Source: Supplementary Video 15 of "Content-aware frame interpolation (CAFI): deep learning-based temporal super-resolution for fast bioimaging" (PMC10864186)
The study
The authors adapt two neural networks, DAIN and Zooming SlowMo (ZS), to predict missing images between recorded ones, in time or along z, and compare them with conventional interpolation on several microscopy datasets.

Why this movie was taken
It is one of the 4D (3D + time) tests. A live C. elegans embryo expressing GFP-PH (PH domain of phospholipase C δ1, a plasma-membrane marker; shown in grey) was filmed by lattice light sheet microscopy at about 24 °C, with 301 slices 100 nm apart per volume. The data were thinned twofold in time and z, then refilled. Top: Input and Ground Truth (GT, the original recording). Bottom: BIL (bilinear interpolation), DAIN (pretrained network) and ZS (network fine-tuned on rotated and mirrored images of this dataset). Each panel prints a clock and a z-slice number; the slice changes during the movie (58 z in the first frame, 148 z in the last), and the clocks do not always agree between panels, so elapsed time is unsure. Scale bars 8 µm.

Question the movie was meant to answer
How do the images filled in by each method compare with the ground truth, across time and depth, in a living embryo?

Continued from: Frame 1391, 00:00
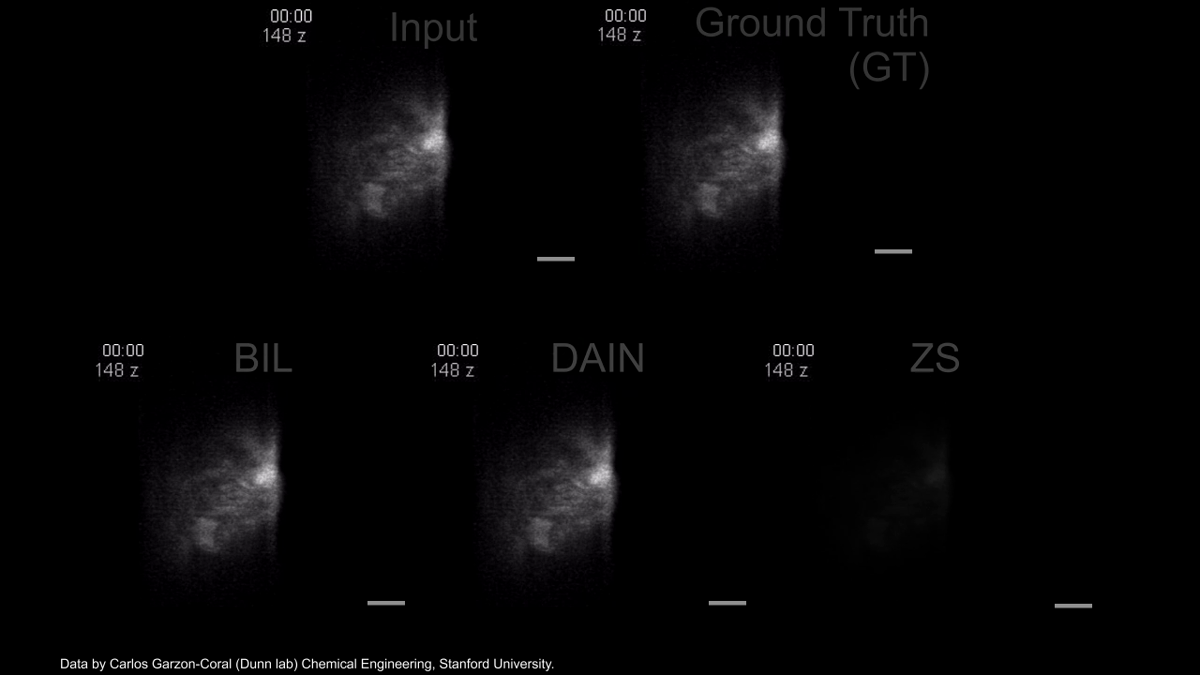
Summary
Early *C. elegans* blastomeres divide the egg by rounding, furrowing and sealing new membrane, then reshape against each other. GFP-PH marks their plasma membranes. At 00:00 four cells are probably present: ABa, ABp, EMS and P2, identities inferred from layout. Putative ABa and ABp are whole at 00:00, half cut in the next ground-truth volume and closed by 00:10, so they cleave almost together. The daughters tighten their contacts while putative P2 rounds by 00:50 and then changes abruptly, perhaps dividing out of plane. Two of the daughters round by 01:40. The right one indents late at 01:50, and the left one furrows inward from its free surface from 02:00 and seals by 02:20. A ruffled wedge cell smooths by 02:40, and another cell spreads into the plane until just after 03:10. Playback then reverses to 00:00, and the rest steps through depth in one still embryo. Real elapsed time is uncertain because the clocks disagree; the Input's minutes, about thirteen between the two rounds of cleavage, look more plausible.

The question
The movie largely answers this. Through depth at 00:00 all three methods closely match the ground truth (mean image correlation 0.93 for BIL, 0.95 for DAIN and 0.95 for ZS, recorded slices included), although ZS smooths the membrane fringe at 2 z. At the time points that had to be filled in, agreement falls to 0.81, 0.85 and 0.85, against 0.95 to 0.97 at recorded ones. BIL is therefore weakest, and DAIN and ZS are nearly tied, though ZS's smoother images may favour it in this score. All struggle when cells change shape between volumes. At 00:10 BIL doubles contacts, DAIN keeps mostly single boundaries but redraws the bright folds as a loop, and ZS leaves a contact ending in a bright tip. At 02:30 BIL doubles the wedge cell's side and ZS blurs its ruffles; all three keep an outer lobe absent from the ground truth. These scores come from compressed video of one plane through time, so they do not give a firm ranking of DAIN against ZS.

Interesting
First, folds gather where blastomeres part, and the wedge cell loses its ruffles as it smooths near 02:30. They could be a membrane reservoir for shape change. The folds are clear but the reservoir role is a guess, since movement through the plane, or a cleavage parallel to it, could look the same. Full-volume surface area measured through division, with membrane tension sensors, would test it.

Second, ABp and ABa contain round, membrane-labelled bodies of similar size (one is the disc at 61 z). AB blastomeres normally engulf the second polar body soon after the four-cell stage begins (PMC11581207), so one body could be that; the other would still need explaining, perhaps as a large vesicle. Confidence is low. A histone marker would reveal polar-body DNA, and an endosomal marker would test the vesicle reading.

Third, ABp's outer rim becomes about twice as bright as putative P2's near the shallow end (5 to 11 z), although the two match within about 20% at 27 to 58 z. That argues for a local cause, such as extra folds on ABp's cap, wall angle or illumination, rather than P2 having less PI(4,5)P2 throughout. ABp also bows into P2 at 12 z, which fits the higher cortical tension of AB cells reported elsewhere (PMC12236823). Confidence is good for the depth dependence and low for its cause. A second membrane marker, rotated views and cortical laser cuts would separate these.

